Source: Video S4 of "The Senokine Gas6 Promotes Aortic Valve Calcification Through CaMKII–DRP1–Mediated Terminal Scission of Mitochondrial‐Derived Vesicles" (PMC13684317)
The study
The authors work with primary human valvular interstitial cells, isolated from non-calcified aortic valves, and culture them in a pro-osteogenic medium used to model valve calcification. They lower or raise the secreted protein Gas6 and ask what this does to mitochondria and to the vesicles derived from them.

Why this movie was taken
It is part of the live imaging of mitochondria after Gas6 was silenced with siRNA, in cells kept in pro-osteogenic medium. Mitochondria were stained with PKmito Deep Red and imaged by time-lapse confocal microscopy, with a z-stack at each time point, about 25 s apart. The movie is a three-dimensional surface reconstruction made in Imaris, so the cyan is a rendered surface of the mitochondrial stain, not raw fluorescence. Single panel; the printed clock runs from 0 to 625 s. The white bar is a scale bar; its length is not given for this movie (it is 1 µm in the matching two-dimensional time-lapse).

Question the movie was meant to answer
What happens, if anything, to the three-dimensional shape of a mitochondrion over time in a Gas6-silenced cell?

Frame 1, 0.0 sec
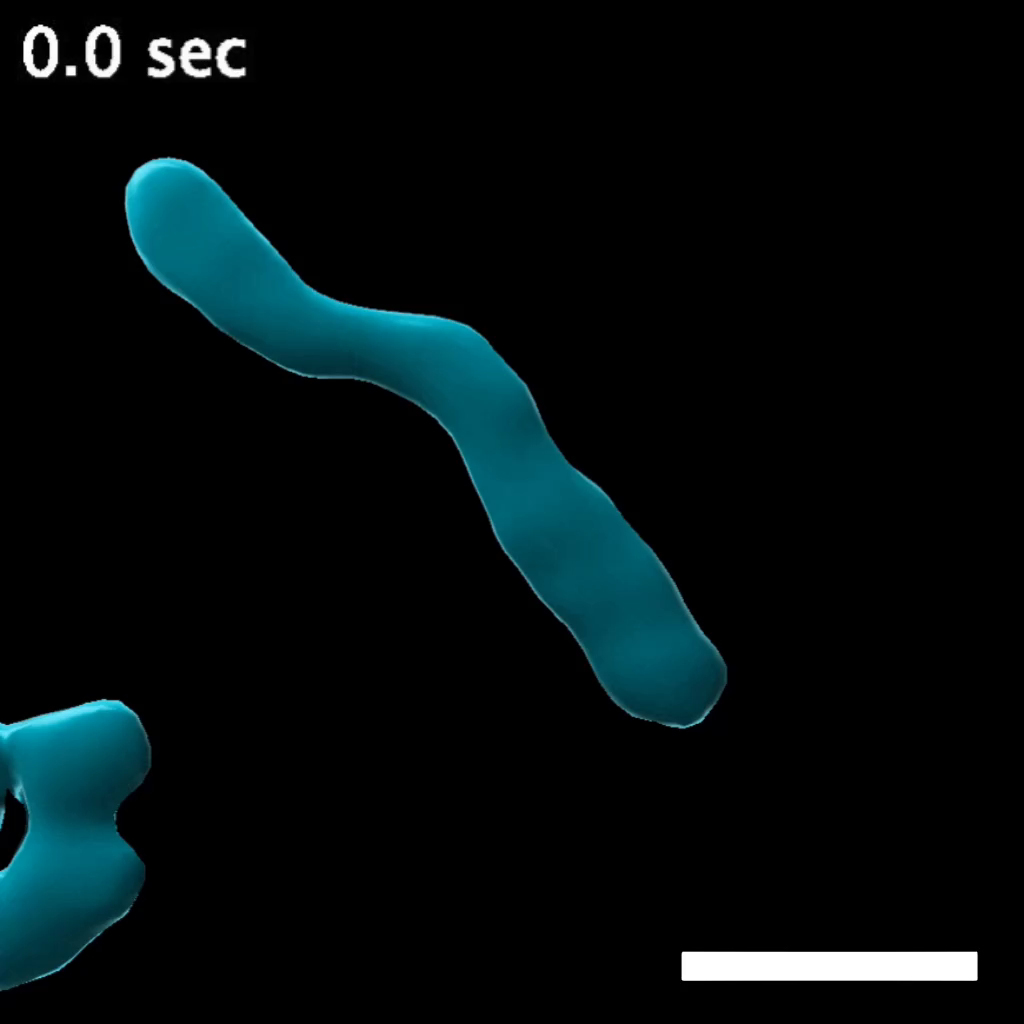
A valvular interstitial cell, the fibroblast-like cell that maintains the aortic valve matrix, keeps its mitochondria in constant remodelling. In other cells, motors move and stretch them along microtubules, mitofusins and OPA1 fuse them, and Drp1 pinches them apart, often where ER and actin have already narrowed the tubule. Mitochondria can also bud off small vesicles carrying selected cargo, a route separate from whole-organelle division. Pro-osteogenic medium pushes these cells toward a mineral-depositing state. Gas6, a secreted ligand of the TAM receptors (Tyro3, Axl, MerTK), has been silenced here, so the experiment asks whether a mitochondrion without normal Gas6 supply keeps its form, divides, swells or sheds pieces.

At the start, the main mitochondrion is one continuous, unbranched tubule with rounded ends, about 2.7 scale bars long, plausibly under 3 µm if the bar is 1 µm. It bends gently and is slimmer midway than toward its ends, but it has no tight neck, bud or detached fragment, so nothing yet commits it to division. A neighbour, only partly in view, encloses a gap, suggesting a looped or branched shape. PKmito dyes mark the inner membrane, so this surface would miss outer-membrane-only vesicles.

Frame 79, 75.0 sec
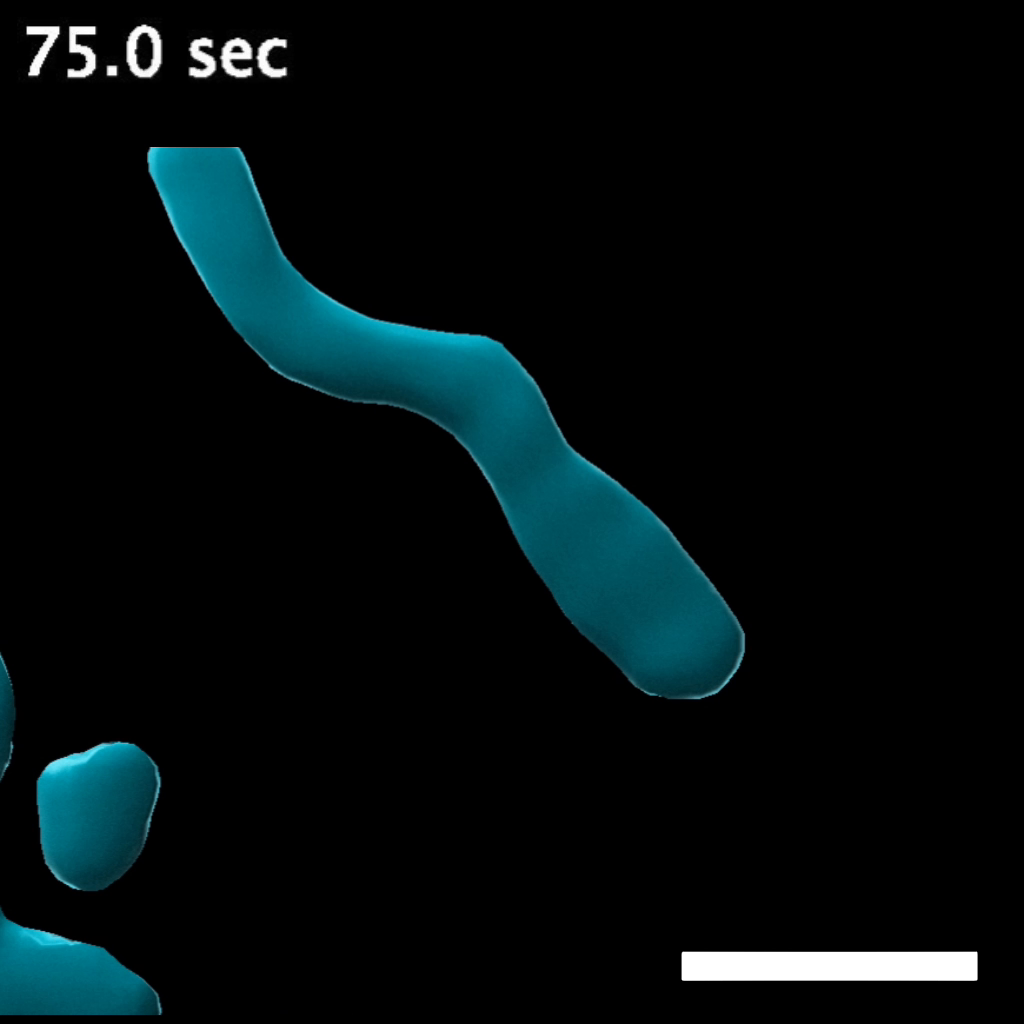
Two behaviours now separate. The main mitochondrion is remodelling without dividing: it stays one continuous tubule, its lower end draws back slightly and broadens, and its upper arm swings upward until the imaged volume cuts it off by 75 s. Its full length can no longer be read, and the slight waist above the swollen end is too wide to call a fission neck. Motor pulling along microtubules and matrix redistribution probably explain this better than net swelling.

The neighbour has opened up, but it may not have broken. By the 25 s time point its waisted, looped body has given way to a separate ovoid piece and a larger body beyond it, and the piece is still separate at 75 s. Scission near the waist, probably by Drp1, could produce this. However, in the matching two-dimensional time-lapse, faint stain still spans the gap beside the ovoid at the moment shown here at 75 s, so a thin bridge below the surface threshold, or blur between close bodies, is at least as likely. At about half a scale bar, the piece suits a small mitochondrial lobe or fragment better than a mitochondria-derived vesicle, which is 70–100 nm across in osteoblasts (PMC11371665).

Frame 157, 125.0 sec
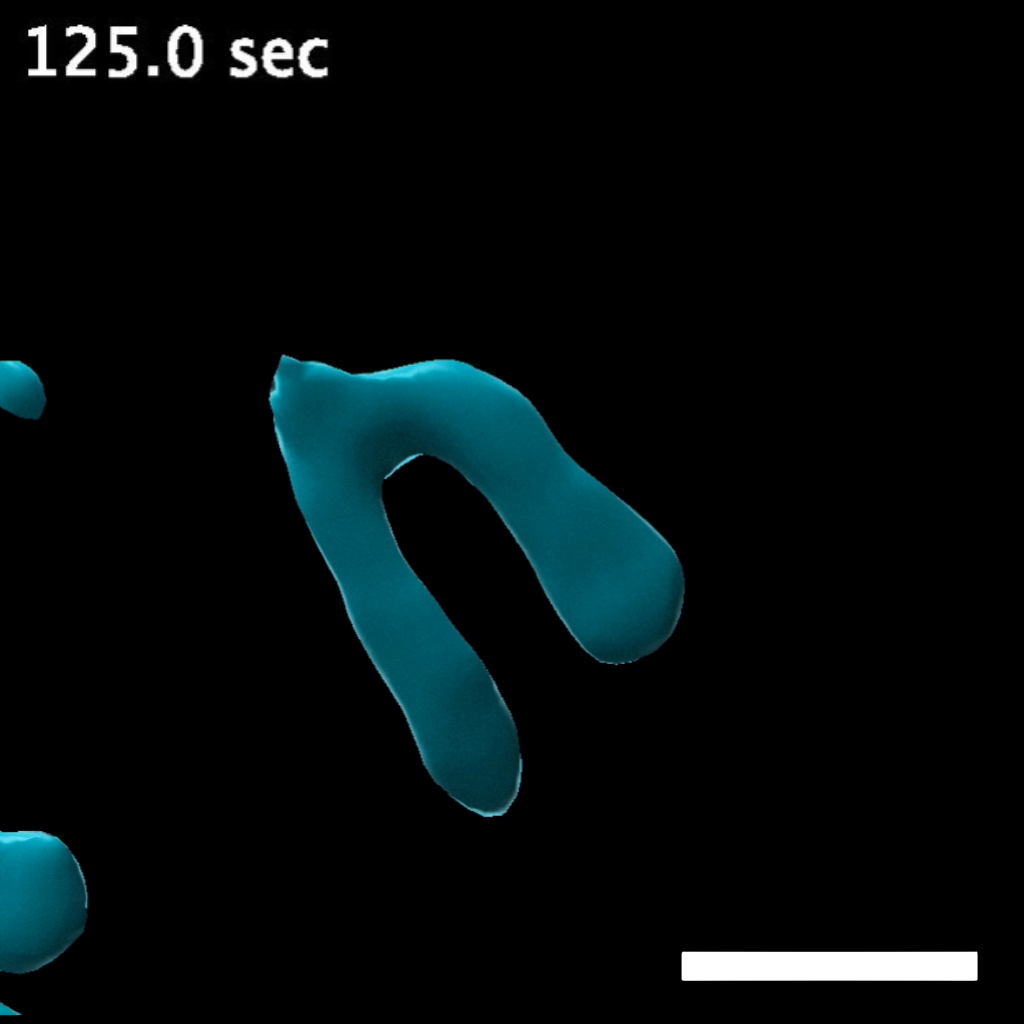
The main mitochondrion still does not divide, but it changes shape abruptly. At 100 s it is one S-shaped tubule with its rounded upper end back in view. By 125 s it is a hairpin: two arms run side by side from a bend, both with blunt closed ends. The path around the hairpin, about 2.8 scale bars, is close to the earlier 2.7, and the projected area rises only about 4%, so the upper arm probably swung over, pulled by a microtubule motor, and neither arm narrows to a fission neck. The bend carries a jagged corner that could mean the old arm has tilted out of the imaged depth while the new arm is a branch or a fused neighbour, but the matching two-dimensional time-lapse shows the same hairpin with a closed bend and no third arm. One sampling step separates the two shapes, so the swing itself is inferred.

The neighbour's scission now looks doubtful: at 100 s the ovoid piece is joined to the larger body, so it either fused again or was never severed. By 125 s separate rounded pieces lie at the edge of view, too incomplete to identify.

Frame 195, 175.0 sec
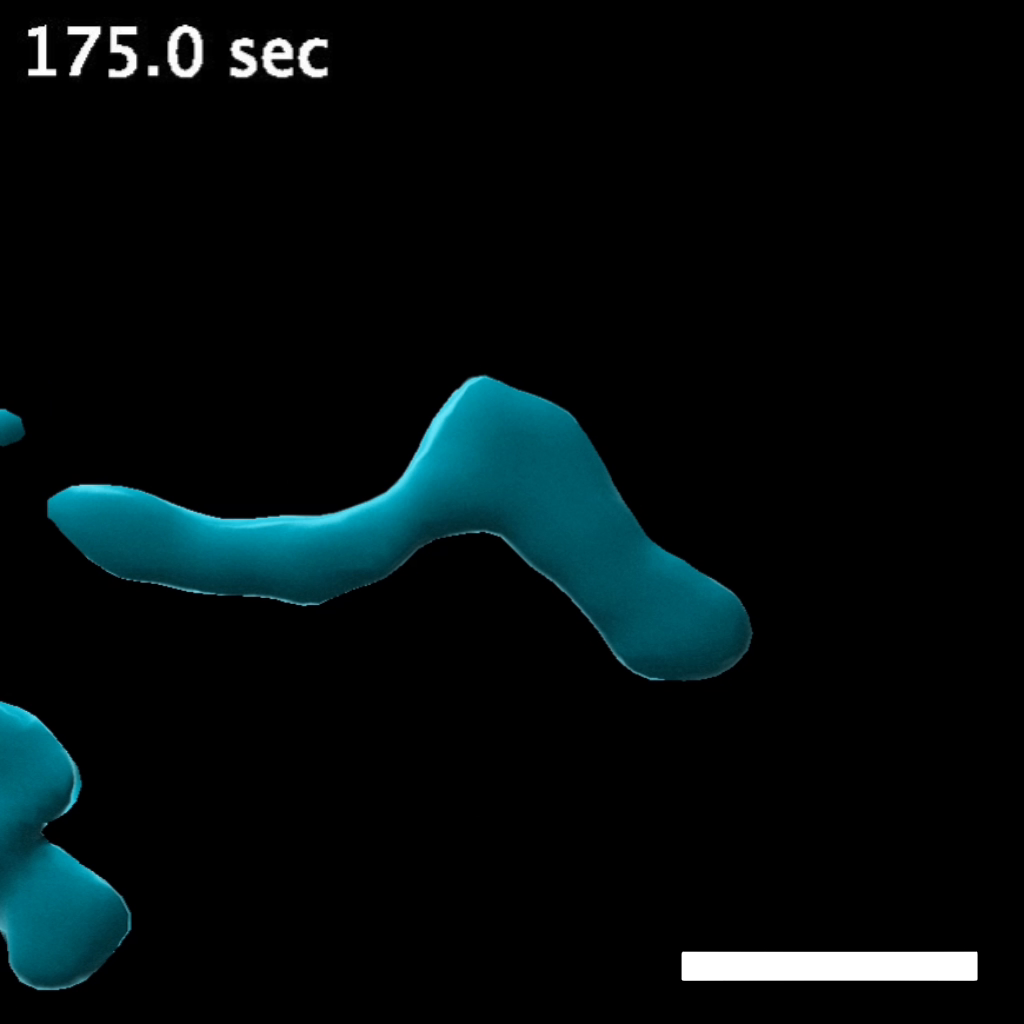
The main mitochondrion unfolds without dividing. Its hairpin opens into one continuous, bent tubule: by 175 s the free arm has swung outward toward the neighbour, while the opposite rounded end has shifted only slightly. The path between its ends is still about 2.6 to 2.8 scale bars, so the same tubule has probably changed posture rather than grown or lost a piece. No third arm remains at the bend, which further weakens the branch or fused-neighbour idea, though the sampling cannot exclude it. The free tip moved about 1.8 bar lengths, easily within motor speeds if the bar is 1 µm; microtubule pulling, with the other end partly tethered, is a plausible cause. The bend has broadened and no segment narrows to a fission neck.

The hairpin's unchanged shape under the 125 and 150 s labels is one time point held across both, because the surfaces advance more slowly than the printed clock, so it says nothing about a pause.

The neighbour now shows two lobes joined at a cleft. Partial division, fusion or drift into view could each explain this.

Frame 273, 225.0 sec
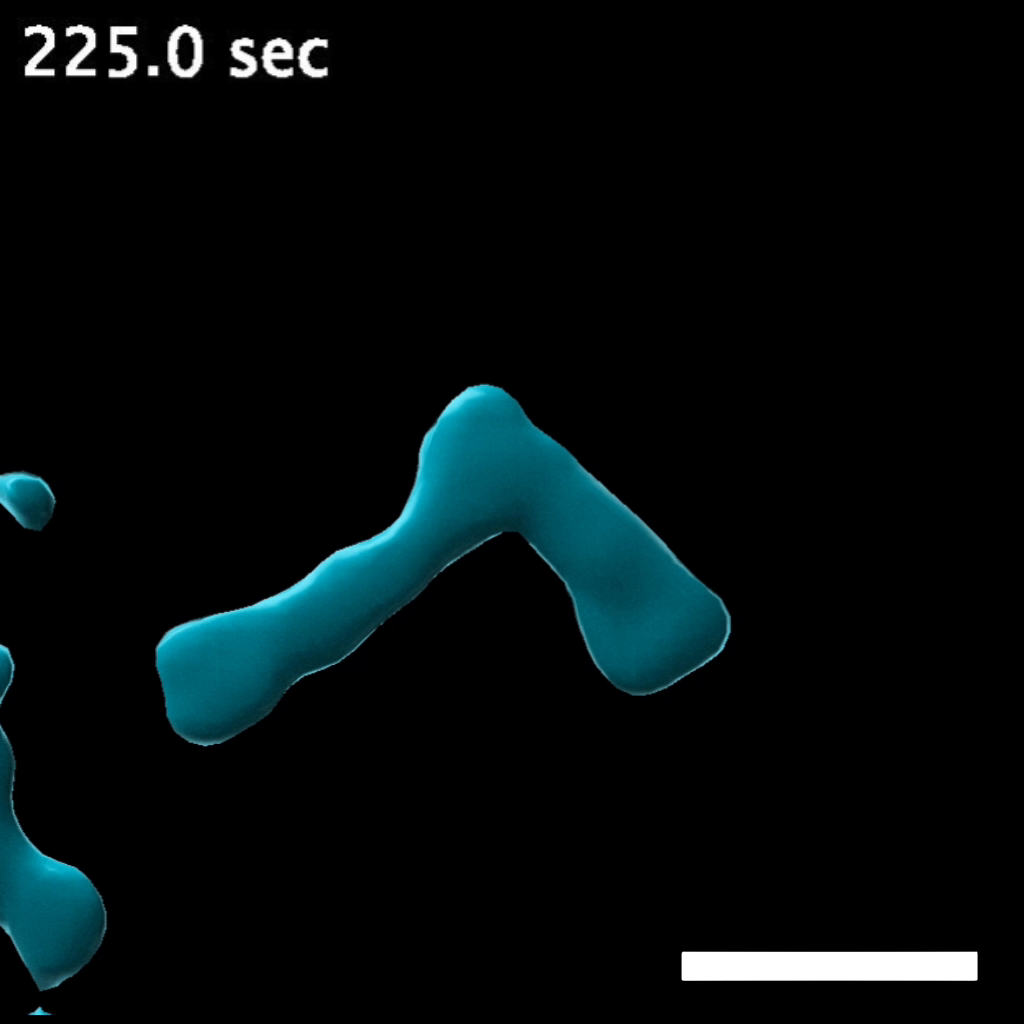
The main mitochondrion stays whole while its free arm draws back from the neighbour. By 200 s that arm curls with its tip upturned, and by 225 s it has straightened and its tapered tip has become a broad, blunt end. The bend and the opposite end hardly move, so both are probably held by microtubule or ER contacts while tension on the free tip is released or a motor reverses. The path between the ends is about 2.3 to 2.4 bars, down from about 2.6, and nearly all of that loss comes in the last step. With a wider end and a slimmer mid-arm, this suggests retraction with matrix shifting into the end, though tilt in depth could also shorten it. The slim segment is long and shallow, not a fission neck.

The neighbour's cleft fills in by 200 s, which argues against scission there; the pieces beside it at 225 s are cut off by the edge of view.

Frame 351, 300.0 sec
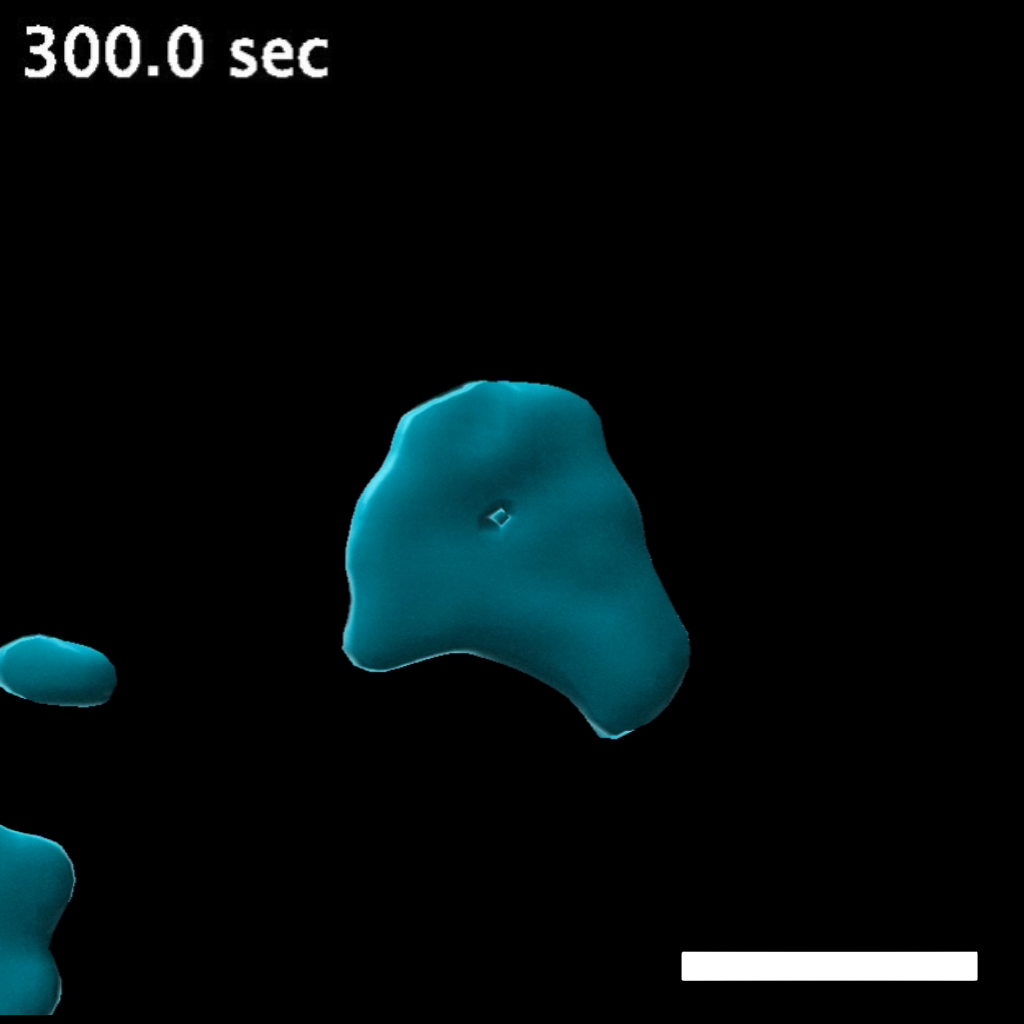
The main mitochondrion closes on itself, passing from an extended tubule to a compact body, still without dividing. Its bend first thickens into a rounded arch while the path along the tubule shortens further, to about 2.1 bars. Then, within a single sampling step, nominally 25 s, the free arm draws in by roughly half a bar length and the space between the arms fills. The crown and the opposite end stay near their earlier positions, so that side is probably still anchored.

The surface shows a broad plate with only a tiny pore near the former inner corner of the bend. In the matching two-dimensional time-lapse, however, the same shape already has a dim centre, about half as bright as its rim at most, enclosed on every side. The plate is therefore probably a tight loop whose narrow centre the surface rendering has filled in. The projected area rises by less than a tenth, which favours folding over large swelling, although depth is hidden. The arms may have fused into a ring, or merely come closer than the microscope can resolve; reopening would favour the second.

Beside the neighbour, a small ovoid piece extends further into view, but the edge still cuts it off, so scission remains unproven.

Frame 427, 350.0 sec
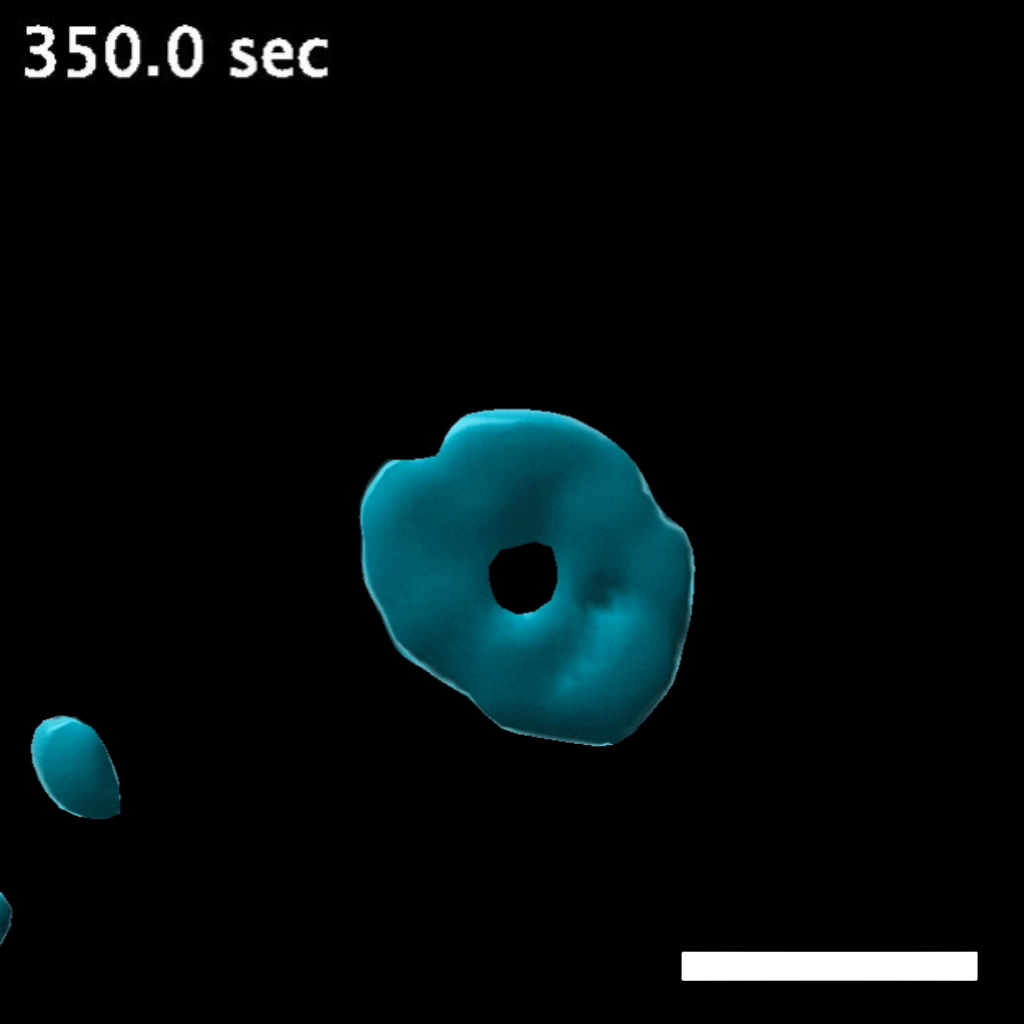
The main mitochondrion resolves into a ring. By 325 s both arm ends have drawn in, the space between them has filled, and the plate has rounded into an ovoid with a slit-like recess. By 350 s that recess is a hole right through, about a quarter of a bar wide, in a ring just over one bar across. The arms have not unfolded: the hole is enclosed all round, and the matching two-dimensional time-lapse also shows a dark centre inside an unbroken rim. Its projected area is similar, so this looks more like curling and end joining than large swelling.

Donuts are linked to mitochondrial oxidative stress in various cells, but they also form during normal osteoblast maturation, where many arise by a hole opening in a globular mitochondrion rather than by a tubule bending round (PMC11371665). Here a bent tubule came first, so bending fits better, and the shape alone does not report stress. True fusion is unproven, since a narrow seam would be unresolved, and the notch near the crown could be an incomplete join.

Beside it, a small ovoid piece, about 0.4 bar long, now lies wholly in view and separate from the neighbour's receding edge, although no scission was seen to produce it.

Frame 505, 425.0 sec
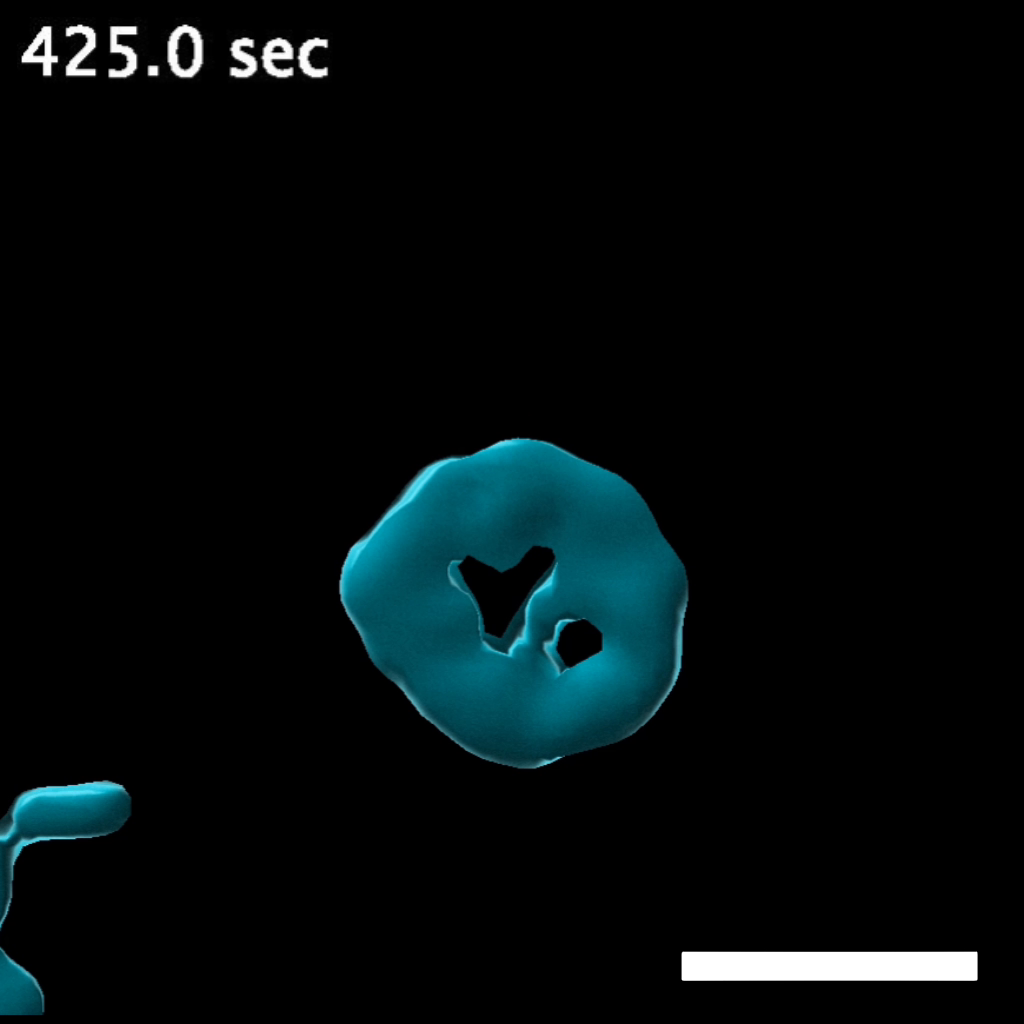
The main mitochondrion holds its ring, but it is not clear that the join is maturing. The notch near the crown, which could have been an incomplete join, becomes shallower and is smoothed away by 425 s on the rendered surface, while the outer diameter stays just over one bar. In the matching two-dimensional time-lapse the rim remains dimmest at that same place, so a thin or incomplete seam may persist beneath the smooth contour.

The central hole stretches, then turns irregular, and a second, smaller opening appears beside it across a thin bridge, close to the pit present at 350 s. Matrix and inner membrane have probably thinned or shifted there, but the stain in the centre is far weaker than in the rim, so a small signal change near the surface threshold could open the pore or create the bridge. The ring neither visibly reopens nor divides; membrane fusion remains unproven.

The small piece turns blocky, and by 425 s a rod in its place joins the neighbour through a thin neck. It probably rejoined or was linked all along by an unresolved tether, so its separation at 350 s no longer supports lasting scission.

